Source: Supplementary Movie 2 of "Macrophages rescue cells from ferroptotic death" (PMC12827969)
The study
The authors induce ferroptosis, an iron-dependent death driven by lipid peroxidation, in human cell lines, mainly with the GPX4 inhibitor RSL3. They wash the drug off, add macrophages or not, and test what the macrophages do to the treated cells.

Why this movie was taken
It is part of the live imaging of co-cultures. BeWo cells (human choriocarcinoma line) were treated with RSL3; in the paper's protocol this lasts 1 h and is followed by washing and addition of THP-1-derived macrophages (time 0). The supplement lists the movie as confocal time-lapse. It is a single panel: transmitted-light-like image with green and red overlaid. The paper describes macrophages labelled with a red/far-red CellTrace dye, but gives no colour key for this movie; what green marks is not stated, so the assignment of both colours is unsure. The printed clock runs from 0.0 to 22.0 hours; frame interval not stated. Scale bar 100 µm.

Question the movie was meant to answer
How do RSL3-treated BeWo cells and macrophages behave together over about a day, in position, contact, shape, membrane appearance and survival?

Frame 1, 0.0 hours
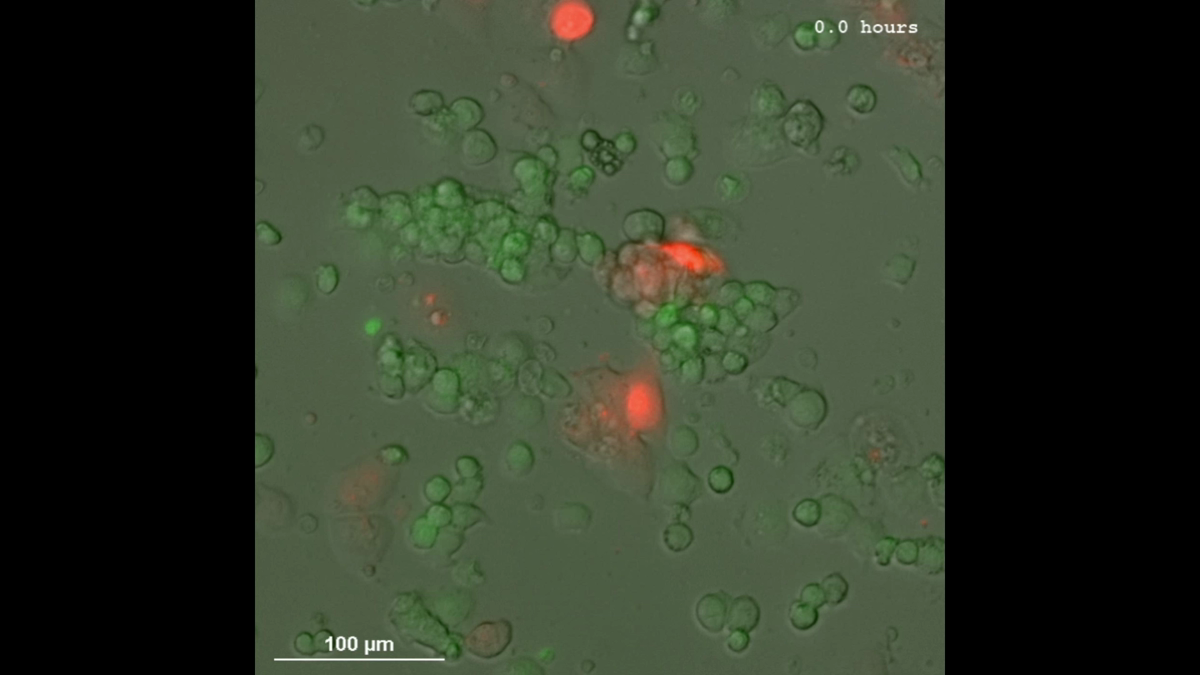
This co-culture pairs trophoblast-derived cancer cells with phagocytes. BeWo cells normally grow as adherent, cohesive epithelial islands and rely on GPX4 to detoxify phospholipid peroxides. RSL3 blocks GPX4, so iron-driven peroxidation can spread through their membranes until ion balance fails, and cells typically swell and rupture. THP-1 macrophages adhere, migrate and can engulf injured cells. With the drug washed off, the experiment asks whether macrophages alter the fate of cells already committed to, or only approaching, lipid damage.

At the start the culture is mixed and already in contact. Many compact, rounded cells, roughly 15–20 µm across, carry one label and sit singly or in grape-like clusters. Fewer, larger cells carry the other, at very uneven strength: one is spread over about 60 µm with a granular, vacuolated margin, another lies stretched along a knot of faintly labelled rounded cells. The paper's companion confocal movie of RSL3-treated BeWo alone contains only this second label, equally uneven, and none of the first. The large cells are therefore almost certainly BeWo and the small, numerous ones the added macrophages; large cells with hardly any label are probably weakly dyed BeWo. Some BeWo look stressed, being granular or bearing smooth, pale, balloon-like swellings, though without a viability dye a single frame cannot establish ferroptotic injury, death or uptake.

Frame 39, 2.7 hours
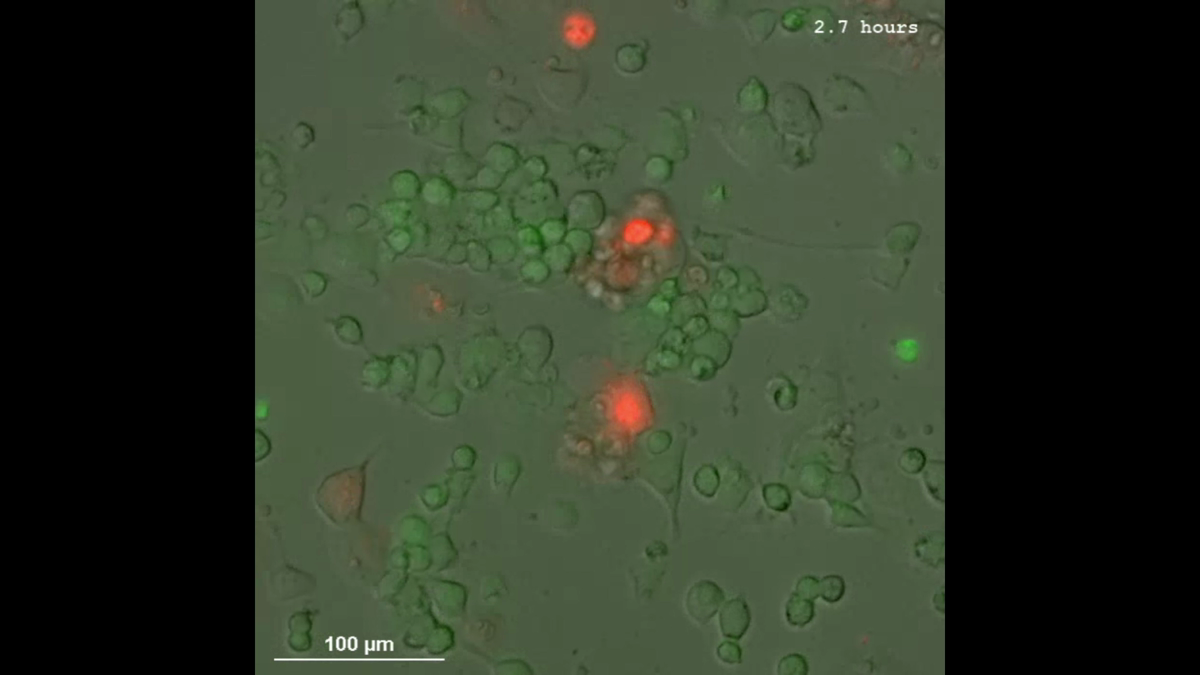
The macrophages are settling and crawling, while the BeWo cells pull in and lose membrane integrity or tension. Over 2.7 hours the grape-like macrophage clusters loosen, and several cells become polarised. One beside the large spread BeWo cell draws out a tapering tail, and another trails a fine process roughly 90–100 µm long, as actin-driven adherent cells do when their rear stays anchored. The large spread BeWo cell meanwhile loses its thin, broad margin and gathers into a granular, vesicle-studded mass. The labelled knot breaks up into pale, bleb-like lobes, and a round, brightly labelled BeWo cell shrinks and shows dark vacuole-like gaps. Of two flat BeWo cells lying side by side, one retracts to a dark-edged, angular body while the other fades to a faint outline.

The injury could be peroxidised membranes failing, but retraction and blebbing also fit other stress. In the companion movie of RSL3-treated BeWo without macrophages, most cells have ballooned and condensed by this time, so damage of this kind needs no macrophage. A small round cell beside the knot now looks faintly tinted with the BeWo label, which could be a shed fragment or acquired material; engulfment is not shown.

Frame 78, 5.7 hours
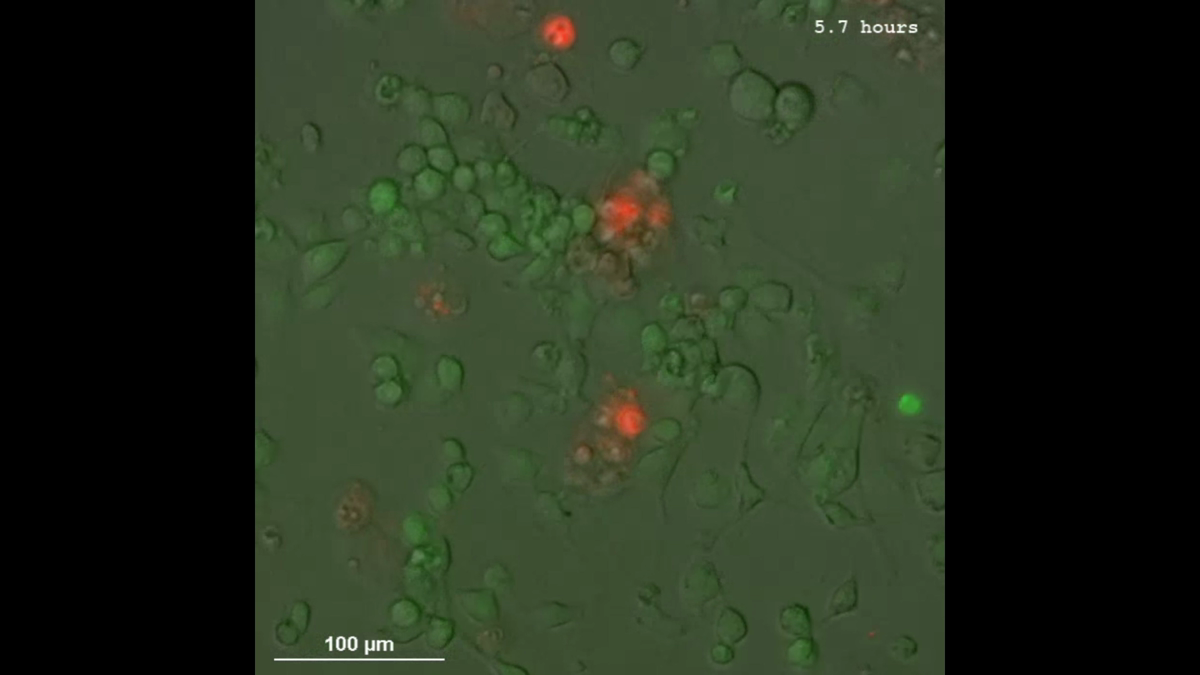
Injury is now advancing among the BeWo cells, while many macrophages stay adherent and mobile. One faintly labelled BeWo cell, beside the flattened neighbour, takes the clearest path: it retracts its processes, becomes a smooth sphere about 28 µm wide by 4.0 hours, pushes out a single clear balloon roughly 20 µm across at 4.3 hours, and by 4.7 hours has shrunk into a vacuolated remnant as the balloon fades. Rounding, one swelling bleb and then membrane breakdown is the ferrostatin-sensitive sequence described in other RSL3-treated cell lines (PMC8167089), so ferroptosis is the best fit here, though no dye confirms it. In the central knot, the bright core breaks into patches, and the large cell below it contracts to a compact core among vesicles.

The neighbouring macrophages draw into a tighter band against the knot, suggesting adhesion or attraction, but uptake is not resolved. Others elongate, and the long trailing process slackens and fades as its cell body moves.

Two spread cells with almost no label of either kind also round into smooth spheres, roughly 20–26 µm wide. They are probably weakly dyed BeWo; they have not burst, so this may be loss of adhesion rather than terminal swelling.

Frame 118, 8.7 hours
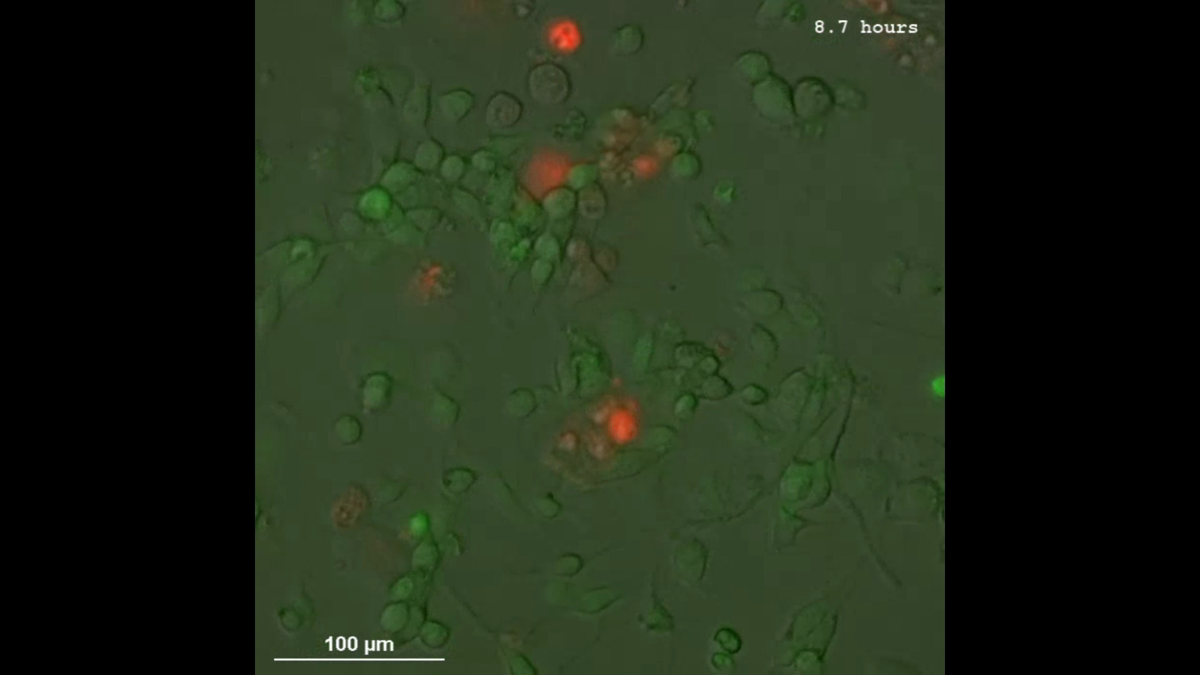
The injured BeWo knot is coming apart among the macrophages, which may be pulling on it, although the BeWo cells could also be moving themselves. By 7.7–8.0 hours its bright core stretches out toward the adjoining macrophages. By 8.7 hours it lies about 40 µm away as a rounded, blurred body partly over them, probably above the focal plane. Vesicular remains stay behind; among the pale round cells left below, one flattens into a thin triangle, which a dead cell would not do. A macrophage at the boundary shows both labels for a time, but by 8.7 hours largely its own again, which points to overlap more than uptake; no enclosing cup is resolved.

Another ruffled macrophage moves up against the lower injured BeWo cell, and an elongated one lies along its flank. Of two faintly labelled polygonal BeWo cells, one has rounded into a sphere about 23 µm wide and the other is retracting but still angular, consistent with lost adhesion. The pair of nearly unlabelled spheres persists, so their rounding was not terminal.

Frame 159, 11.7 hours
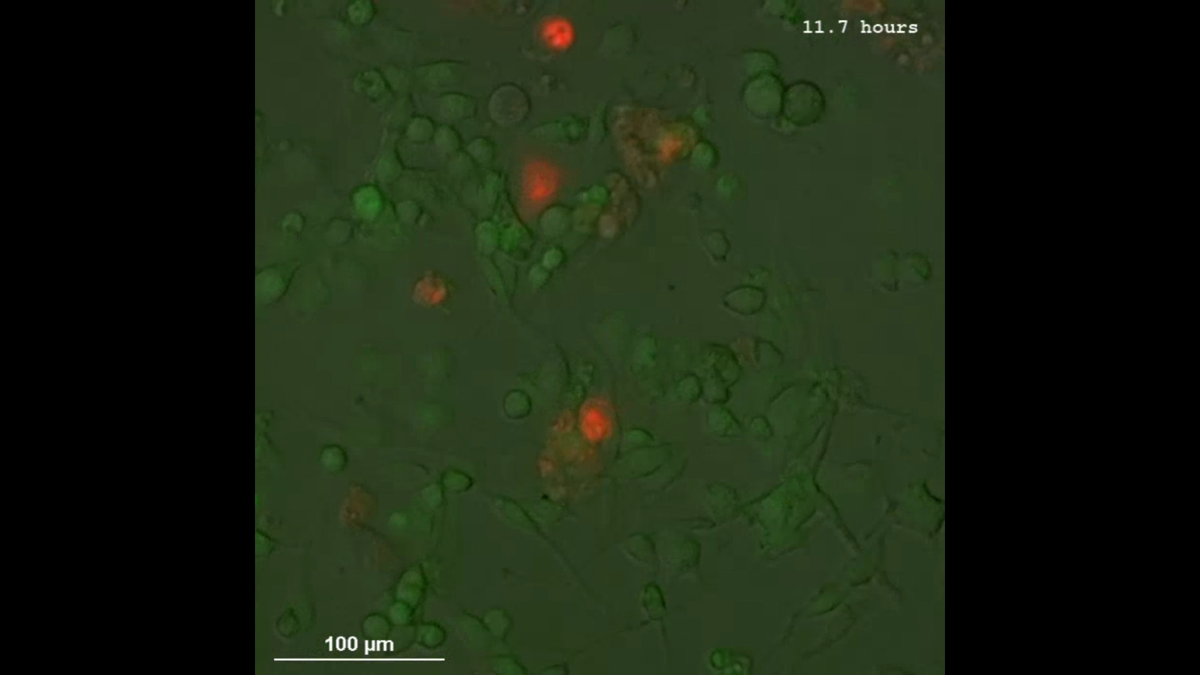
Injured BeWo cells are now both rupturing and being drawn into close association with macrophages. The faintly labelled sphere widens from about 23 µm at 8.7 hours to 27 µm at 10.0–10.7 hours, roughly a 1.5-fold gain in volume if it stays spherical, then is reduced to a small granular remnant by 11.0. Its neighbour rounds up and swells from about 20 to 23 µm. Swelling followed by abrupt collapse fits osmotic membrane rupture, as in ferroptosis, though secondary necrosis could look similar; no macrophage visibly grips the first cell before it collapses.

At the lower injured cell, the ruffled macrophage makes contact by about 9 hours and moves over the vesicular part, which then shows both labels while the bright core persists. At the far edge of the old knot, a brightly labelled BeWo body moves into the place of a vacuolated macrophage between 9.3 and 10.7 hours and both labels then coincide there. This is the best candidate for uptake so far, but stacked cells could also explain it. The pale triangular cell retracts along a thin thread toward the granular mass and gathers with macrophages beside it.

Elsewhere, a clump of macrophage-labelled material, apparently more than one cell, spreads into a stellate shape with long processes.

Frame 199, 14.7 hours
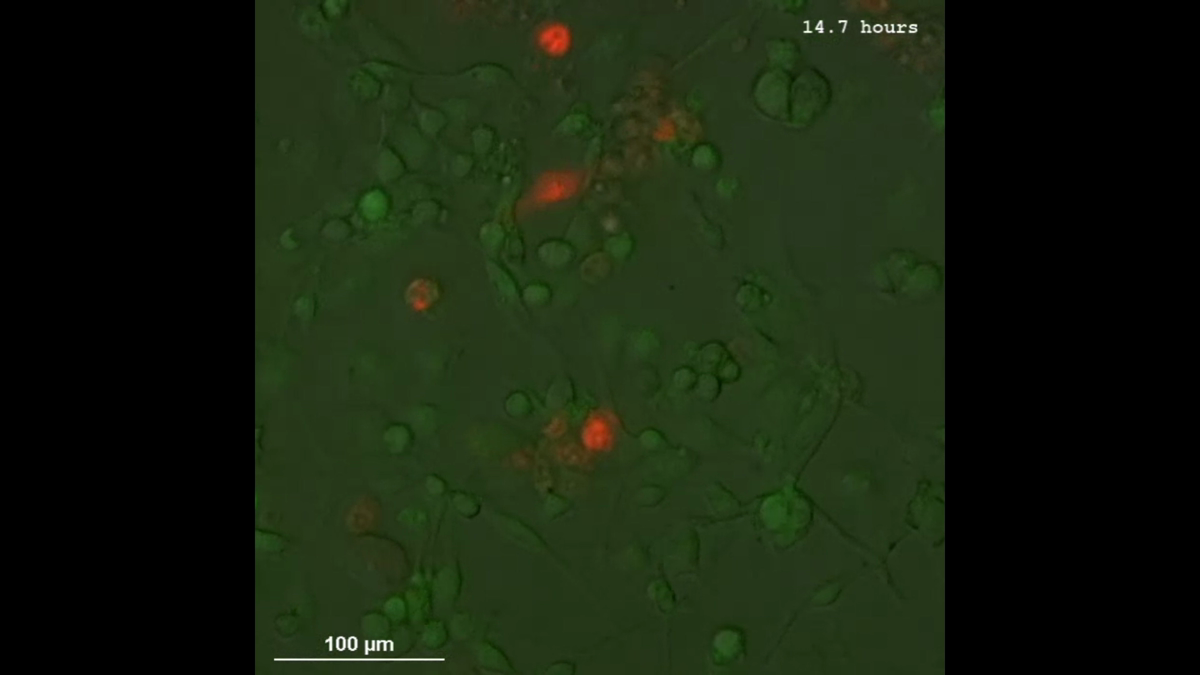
Membrane failure continues, while several contacts between macrophages and BeWo prove separable. The second faintly labelled BeWo sphere bursts between 11.7 and 12.0 hours, leaving a granular remnant like its neighbour's. Near the old knot, the pale BeWo cell that had been spread earlier rounds up to roughly 25 µm by 13.3–14.3 hours and is reduced to small remnants by 14.7. This slow rounding followed by collapse within about 20 minutes fits osmotic rupture, though no dye confirms ferroptosis.

A mixed-label pair moves off from the pale mass and by 14.3 hours resolves into a macrophage and a separate tinted sphere, so overlapping labels there did not mean engulfment. At the lower mass, the macrophage that had lain over it moves out on the far side, blurred above the focal plane, with granules of BeWo label still over it, while the mass is stretched and loosened in its wake. That fits removal of small pieces, or fragments stuck to its surface.

The displaced bright BeWo body stretches into a spindle reaching toward neighbouring macrophages; it may be under tension, or be a living, polarising cell.

The macrophage-labelled stellate clump retracts to a round body with thin processes. The two large spheres press into a broad, straight interface; they were separate cells from the start, so this is adhesion, as between epithelial cells, rather than a recent division.

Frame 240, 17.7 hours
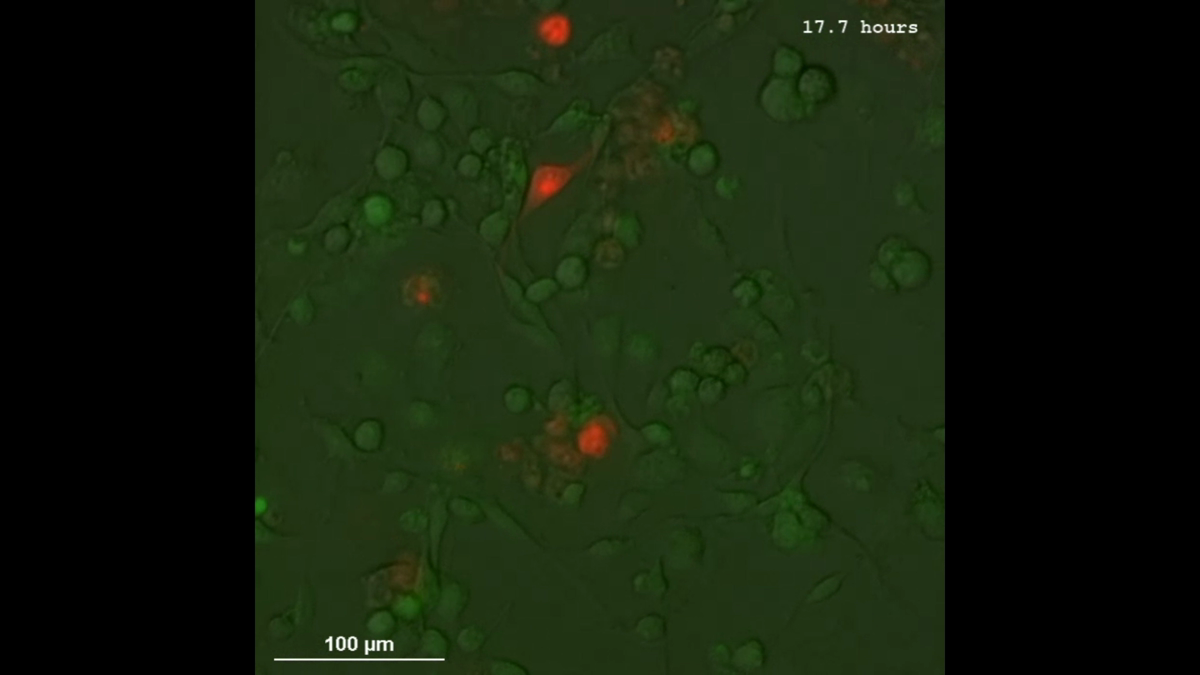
The bright body displaced from the knot now behaves like a living, adherent BeWo cell. From a blurred spindle it becomes sharply outlined and angular, with a bright central body and two tapering processes, one running toward the granular mass and the other, clear by about 16.7 hours, down along the elongated macrophages. Its earlier displacement may therefore have been its own movement. It has outlasted the RSL3 pulse and regained adhesion; no cell re-spreads in the companion confocal movie without macrophages, but one cell cannot show that macrophages caused this.

At the lower left, the shrunken remnant of the BeWo cell that burst near 4.7 hours, which had stayed almost in place for about ten hours, is carried some 36 µm between 16.0 and 17.3 hours, together with its flattened neighbour, against a macrophage cluster with taut processes. A burst remnant is unlikely to crawl, so either the macrophages or the contracting neighbour pulled it; uptake remains unresolved.

The isolated vacuolated body gradually loses its outline, leaving a dim halo around a small bright spot. One of the paired spheres narrows in outline by 16.7–17.7 hours while its partner stays smooth, and the formerly stellate macrophage clump becomes lobed.

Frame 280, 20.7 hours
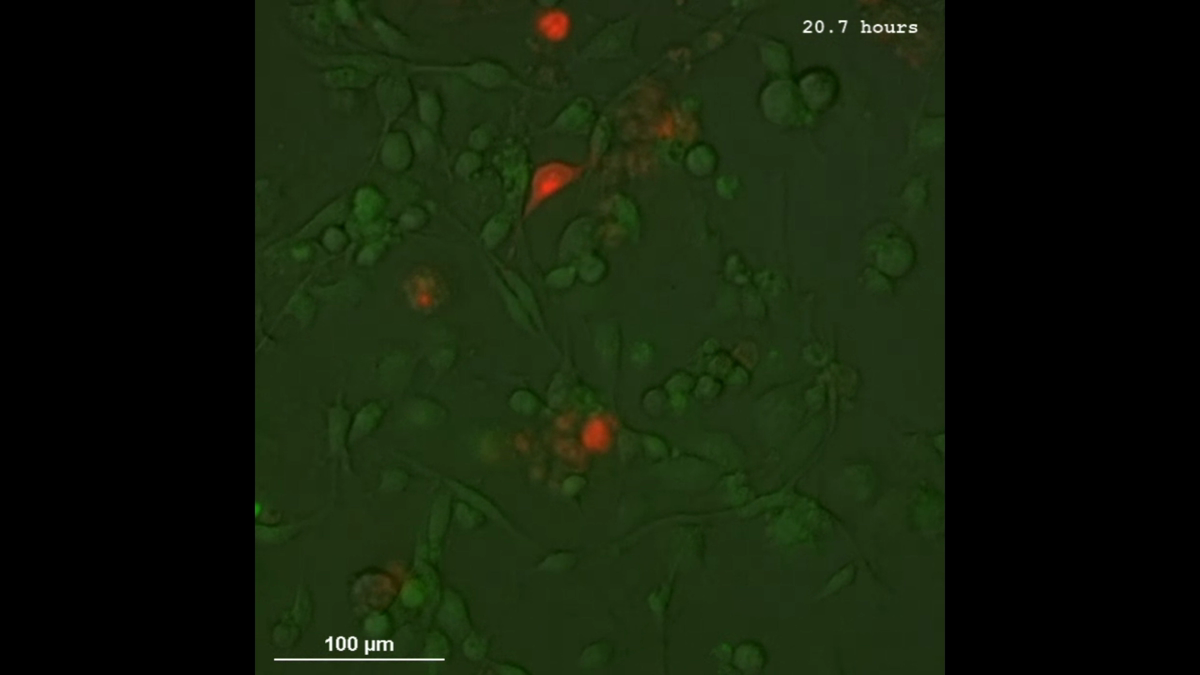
The surviving cells are mostly re-spreading, while the worst-injured BeWo persist as uncleared remains. Among the macrophages, a round cell left of the lower mass elongates beside a spindle-shaped neighbour by 20–20.7 hours, a compact cluster opens into a chain, and long processes reach the lobed clump, now flatter, as in active actin-driven adhesion. The angular bright BeWo cell keeps its shape but its lower process thins and shortens, more like a living cell adjusting its adhesions than debris.

At the lower left, the pale cell dragged in with the old remnant changes from a crumpled body to a smooth, tinted sphere by about 19.3–20 hours while touching the macrophages. A cell that can round up again probably still had an intact membrane, so the pair need not both have been dead.

The vacuolated remnant and the lower globular mass barely change, so neighbours are not clearing them quickly. The tinted sphere below the old knot does lose its outline between macrophages that curve around it; it may be collapsing or being engulfed, but overlap is possible. One ruffled macrophage-labelled cell breaks into lobes between 19.0 and 19.7 hours, so decline is not confined to BeWo.

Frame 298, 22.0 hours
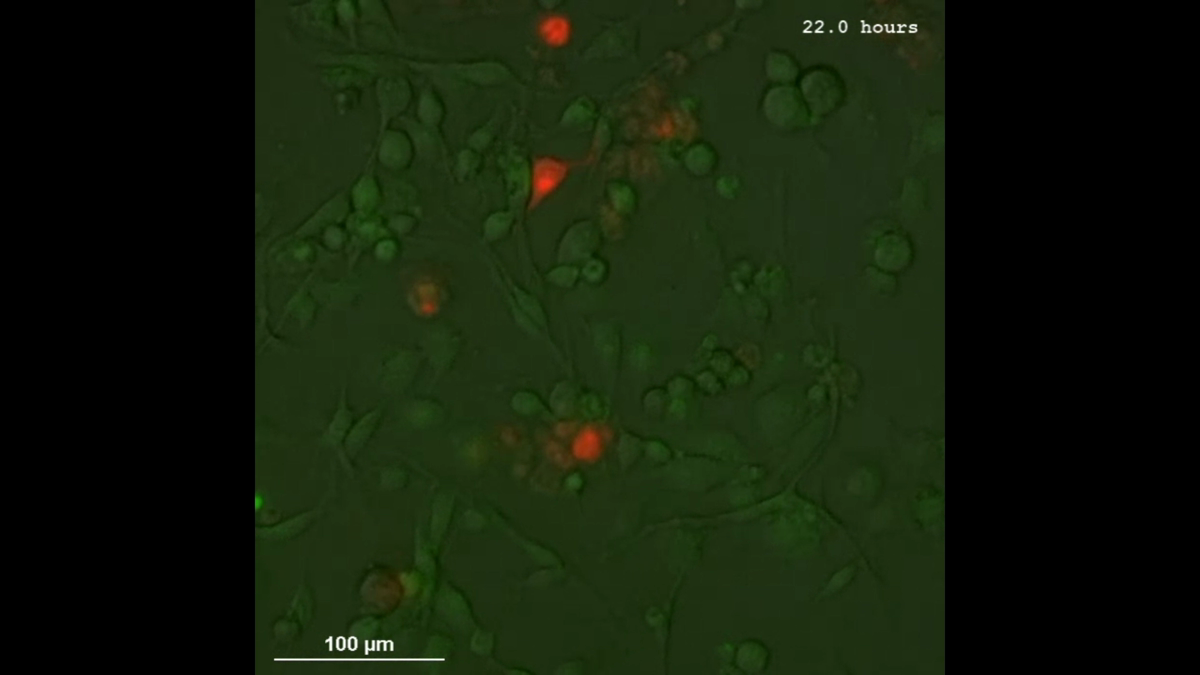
The co-culture ends in a mixed state, with living cells still remodelling their adhesions beside injured BeWo that have not been cleared. The angular bright BeWo cell broadens into a triangle, shortens its lower process and keeps a thin one toward the granular mass, as an adherent cell under actomyosin tension would. The lobed macrophage clump keeps flattening along its long processes, and the cluster of smooth spheres stays intact.

The macrophage curving around the tinted sphere rounds up by about 21 hours and sits beside the tinted material, which remains visible, so engulfment there is not complete.

At the lower left, the smooth BeWo sphere stays pressed against a bright macrophage whose labelled area shrinks and which takes on the BeWo label as well by 22.0 hours. Nibbling or uptake could do this, but so could the sphere sliding over it. The vacuolated remnant and lower globular mass persist. BeWo survival is clearly uneven, but without a death dye or a matched no-macrophage field, this movie alone cannot show whether macrophages rescued or harmed them.

